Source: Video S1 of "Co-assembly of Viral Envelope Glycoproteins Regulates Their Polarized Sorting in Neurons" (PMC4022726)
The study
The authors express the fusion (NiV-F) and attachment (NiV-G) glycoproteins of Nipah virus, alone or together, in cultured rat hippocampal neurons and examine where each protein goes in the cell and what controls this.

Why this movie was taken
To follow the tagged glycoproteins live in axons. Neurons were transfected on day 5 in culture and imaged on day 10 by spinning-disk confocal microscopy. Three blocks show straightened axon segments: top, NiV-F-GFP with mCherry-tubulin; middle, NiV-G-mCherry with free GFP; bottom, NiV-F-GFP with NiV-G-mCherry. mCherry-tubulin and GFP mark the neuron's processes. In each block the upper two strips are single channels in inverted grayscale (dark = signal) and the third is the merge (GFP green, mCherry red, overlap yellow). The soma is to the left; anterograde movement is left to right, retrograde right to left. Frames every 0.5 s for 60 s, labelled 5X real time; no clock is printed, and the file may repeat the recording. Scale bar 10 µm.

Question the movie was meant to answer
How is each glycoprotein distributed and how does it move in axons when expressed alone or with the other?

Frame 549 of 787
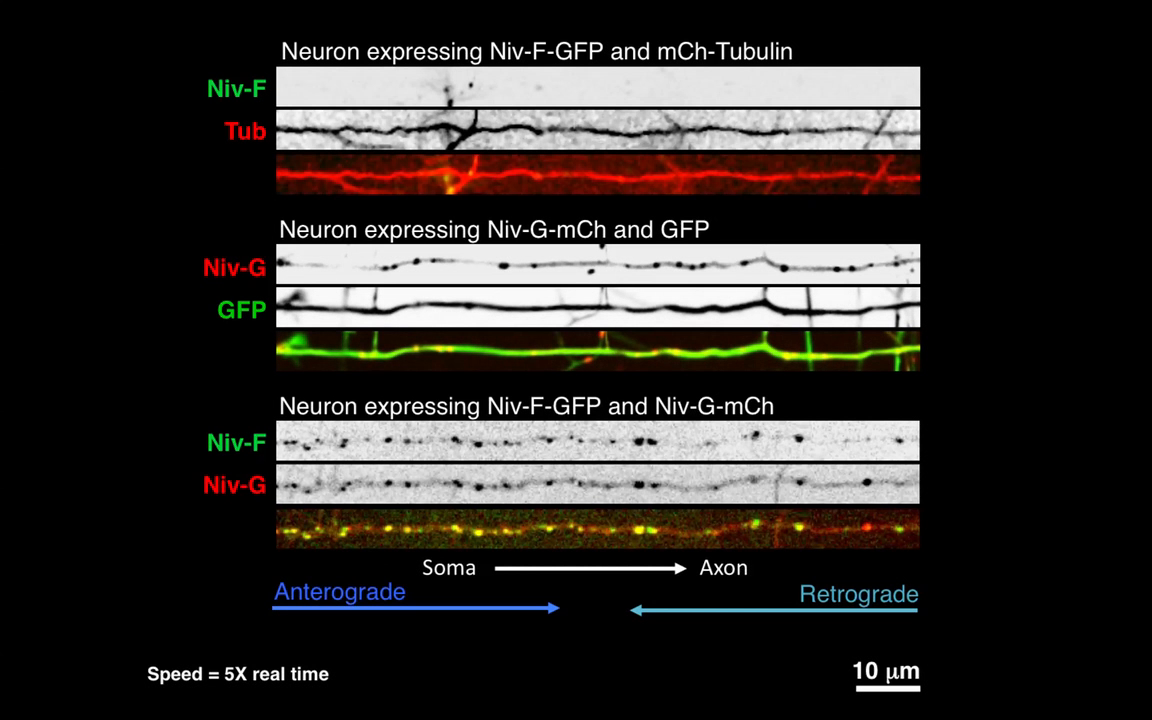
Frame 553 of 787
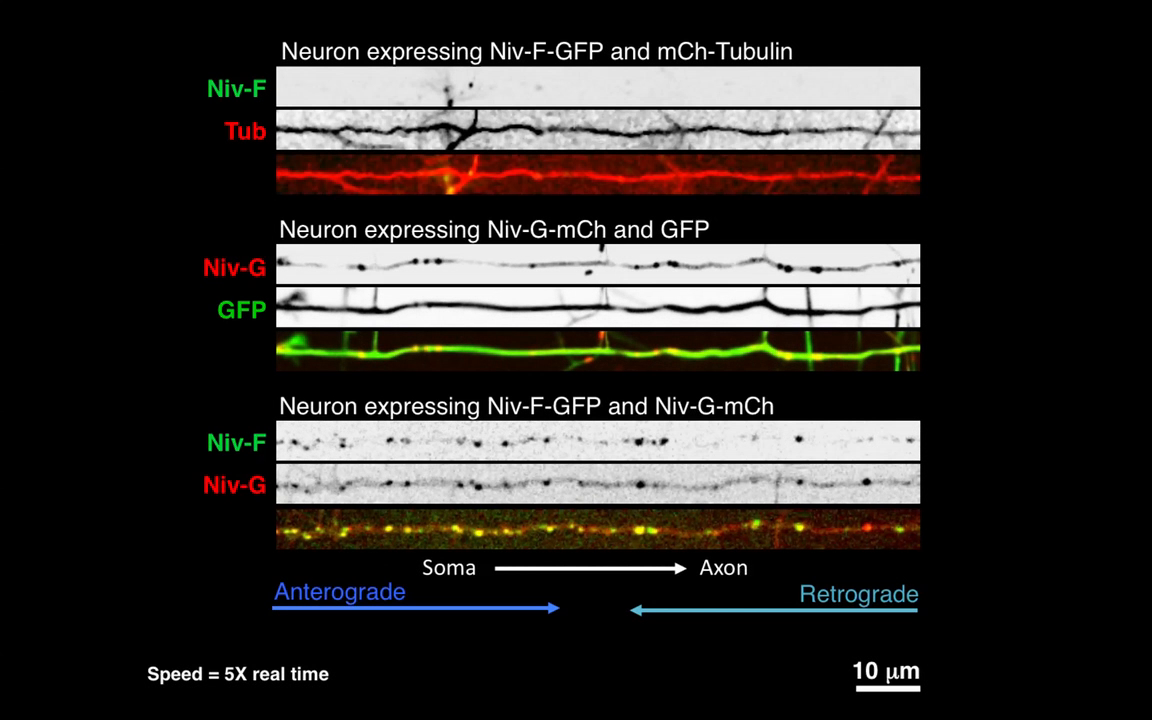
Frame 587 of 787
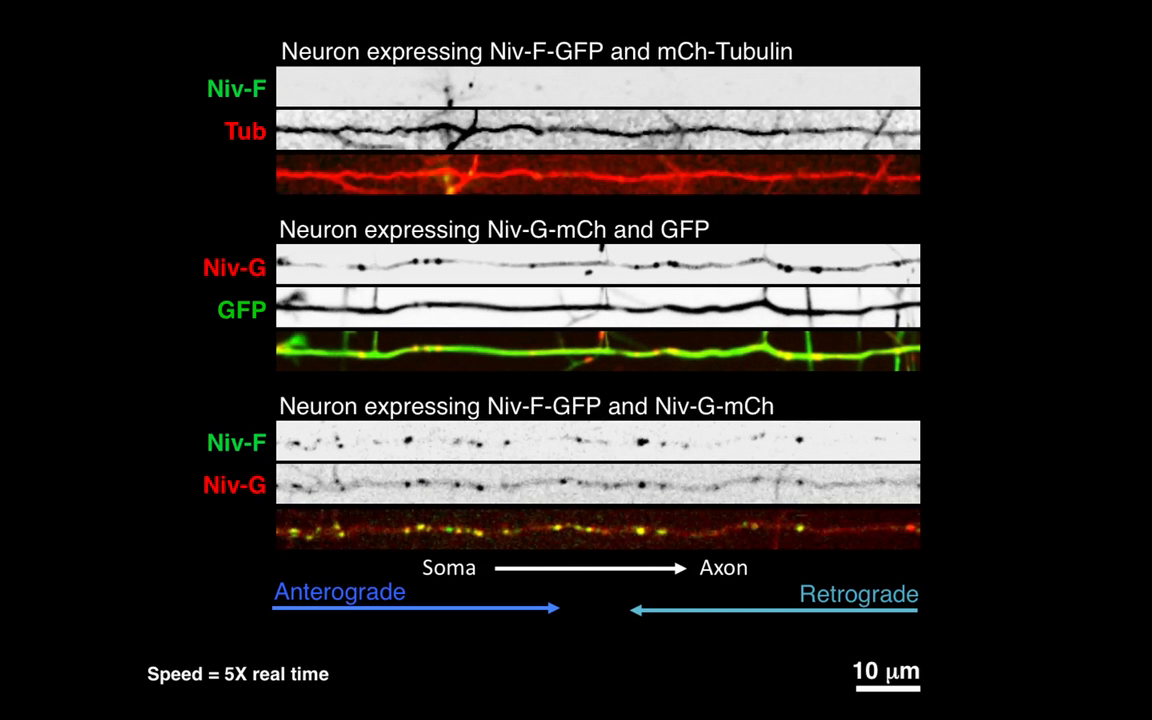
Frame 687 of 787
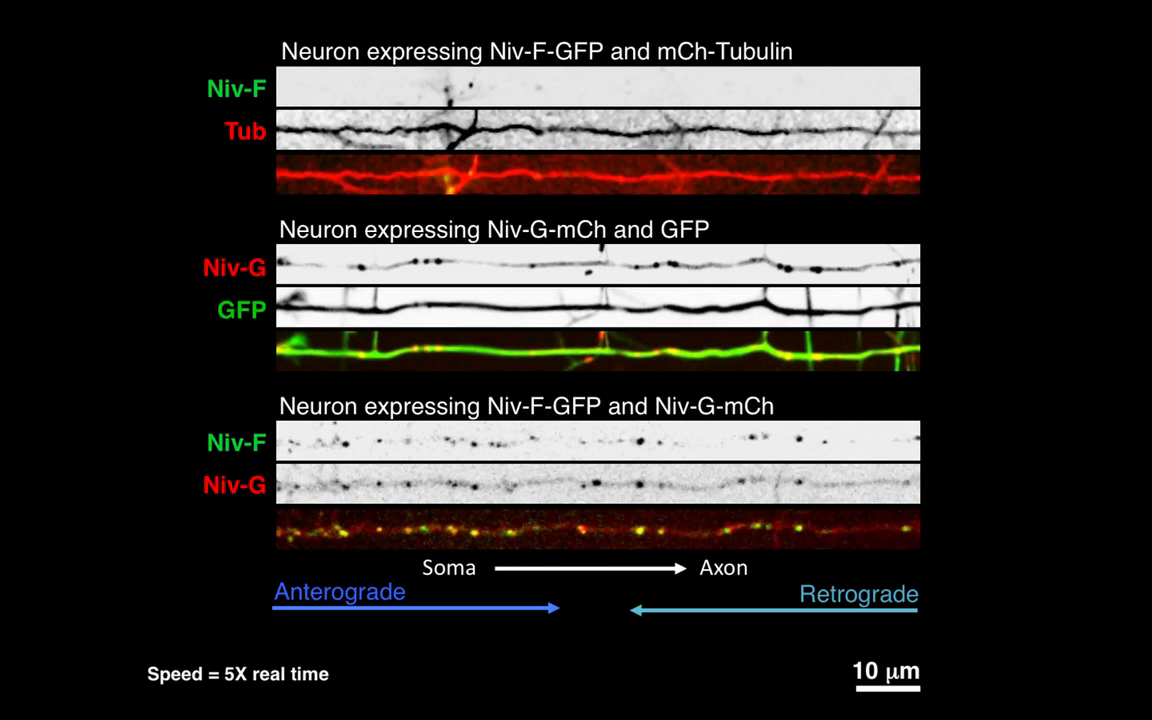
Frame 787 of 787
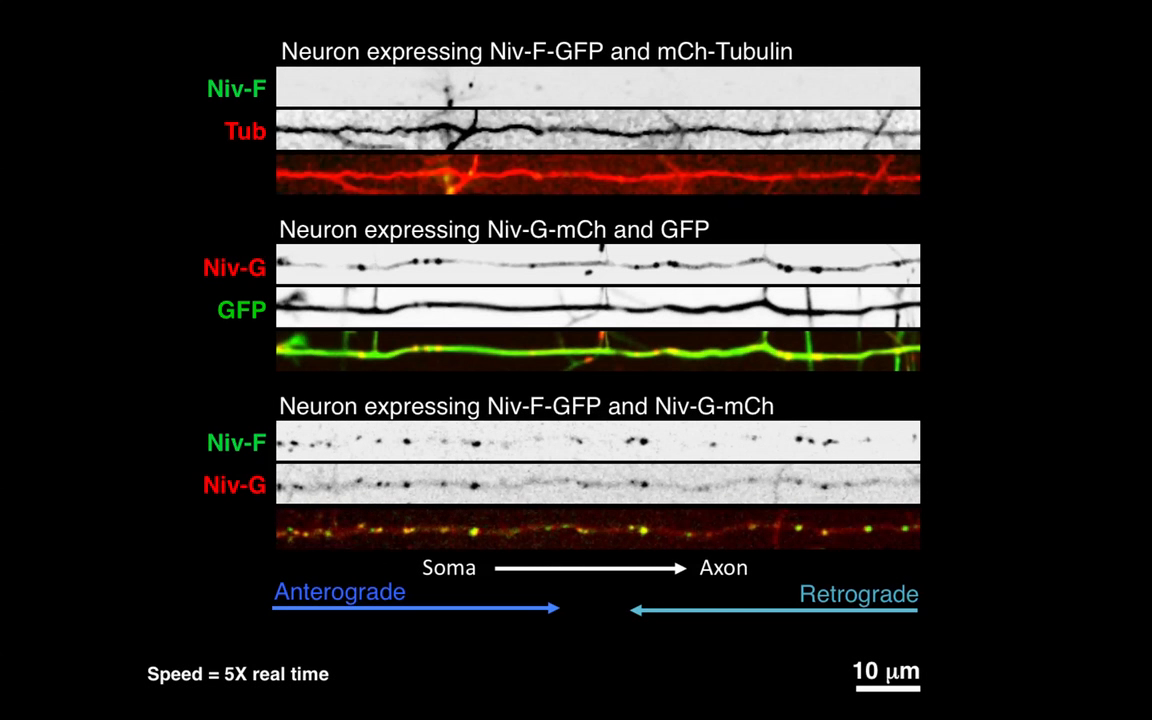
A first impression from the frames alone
A large NiV-G-rich carrier with little NiV-F runs outward without stopping past the paused shared puncta. Frames: one of the brightest moving NiV-G puncta crosses the ~100 µm segment at about 2.5 µm/s, then 3 to 4 µm/s. It passes the anchored NiV-F/NiV-G puncta without stopping, while the puncta containing both proteins advance in short steps. Frames 629, 652, 674 and 697 show it as almost pure NiV-G in the merge. Knowledge: such speeds suit a fast kinesin. Inference: NiV-G may use two outward carrier classes, one processive and NiV-F-poor, the other halting and shared. If so, much of the cotransport could happen in endosomes after delivery rather than in shared secretory carriers. That would change how NiV-G helps NiV-F into the axon. It is a single clear event.

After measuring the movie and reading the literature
Fast Nipah G carrier with little F protein
In one neuron's axon, one bright carrier rich in the Nipah attachment protein and poor in the fusion protein crossed the whole 100 µm segment outward, but several carriers rich in the fusion protein moved as fast, and the paper's own kymograph already shows the event.

When Nipah virus F and G are made together in a hippocampal neuron, most axonal carriers hold both. The reader saw a bright G-rich, F-poor carrier run outward and proposed a fast F-poor carrier class beside halting shared ones.

What cannot be settled comes first. There is one coexpressing axon, exposures are sequential, and no Golgi, endosome or motor label is present. Mechanism, and whether F and G join after delivery, are untested.

The carrier is real. It crosses all 100 µm between about frames 600 and 757 at a mean of 2.96 µm/s, taking about 0.22 s per file frame (inferred). It nearly halts once but passes the anchored puncta. The grayscale strips are about 2 s out of step, so a spot present in one and absent in the other proves nothing; the merge is in step. There its green/red ratio is 0.28, against 0.89-4.7 in 11 other tracks. Weak F is detectable in the first two thirds of the run, not in the last.

The contrast fails. Of 13 hand-picked tracks, 2 are G-rich. The second waits at 92-93 µm before leaving at about 2 µm/s. Three well-sampled F-rich outward tracks move at 2.6-3.5 µm/s; three are slow. Speed does not fall with F content: rho +0.36 (p 0.22, n 13), and +0.52 (p 0.08, n 12) for outward tracks only. The slowest stretch of each track shows no link either (+0.38, p 0.28, n 10). In the reader's favour, only the G-rich carrier was followed across the full segment, and my waypoints cut shared tracks at anchored puncta, so pausing was not compared fairly.

The event is in the paper. Fig. 7C is this axon's kymograph and both G-rich carriers are its red-orange lines. Fig. 7F counts 96-97% of outward axonal carriers as shared. G alone moves freely in axons, and the authors already favour endosomes as the meeting site. The fixed-cell coexpression figures do not resolve carriers.

The simplest reading is variable loading, with G-rich carriers as a tail. Stationary positions with ratios of 0.43-0.84 partly fill the gap, though they are dim. Against this, the two G-rich movers stand apart from the other 11, so a separate loading route remains possible. Separate cargo carriers in axons are known, and F and G clusters distribute randomly on membranes. All that is new is the F:G ratio and speed of 13 tracks in one published axon.

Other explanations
1. Two outward classes, fast F-poor and halting shared (reader). About 8%. FOR: colour separation; only the G-rich track crosses all 100 µm. AGAINST: F-rich carriers at 2.6-3.5 µm/s, the second G-rich carrier pauses, four correlations all positive.
2. Carriers loaded differently (G-only post-Golgi versus F-G endosomal), same speed. About 15%. FOR: gap among movers; NiV-G leaves the Golgi later and the authors place complex formation in endosomes. AGAINST: 2 events; intermediate ratios among stationary puncta; no compartment label. 
3. F-poverty from sequential exposure or the strip lag. About 2% as whole cause. FOR: exposures are sequential, strips about 2 s apart. AGAINST: the merge is in step; one-frame shifts never restore a strong green signal; equally fast carriers stay green.
4. Unresolved mixture, including an overexpression or fluorophore-maturation effect. About 10%. Untested.

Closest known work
PMC4022726 (opened, source), the nearest: same axon, same event, drawn in Fig. 7C and covered by the counts in 7F. Left as new: only the measured F:G ratio and speed for 13 tracks in that axon.
PMC5132087 (opened, passages): SCG axons carry BACE1, NMNAT2 and mitochondria in largely separate carriers; BACE1 anterograde mean 1.40, maximum 2.45 µm/s. Same: independently moving cargoes. Differs: host cargoes that are not known partners.
PMC6076310 (opened, passages): NiV F and G clusters are randomly distributed on the plasma membrane and incorporated stochastically. Same: variable F:G. Differs: surface and particles, not axonal carriers.
PMC7010296, PMC2361720 (search openings only): alphaherpesvirus axonal sorting.

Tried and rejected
Direct comparison of the F and G strips: they are about 2 s out of step. Green maximum over red mean: biased (0.68), replaced by symmetric means with time-shifted nulls. First crop missed the block. Shear spectrum of the G-alone block: too crowded to give carrier speeds. Dendrite kymograph: saturated, redone, still too crowded for fast single runs. F strip along the lag-corrected G track: 19-20 at the expected lag against about 4-12 at most shifts, supportive but weak.

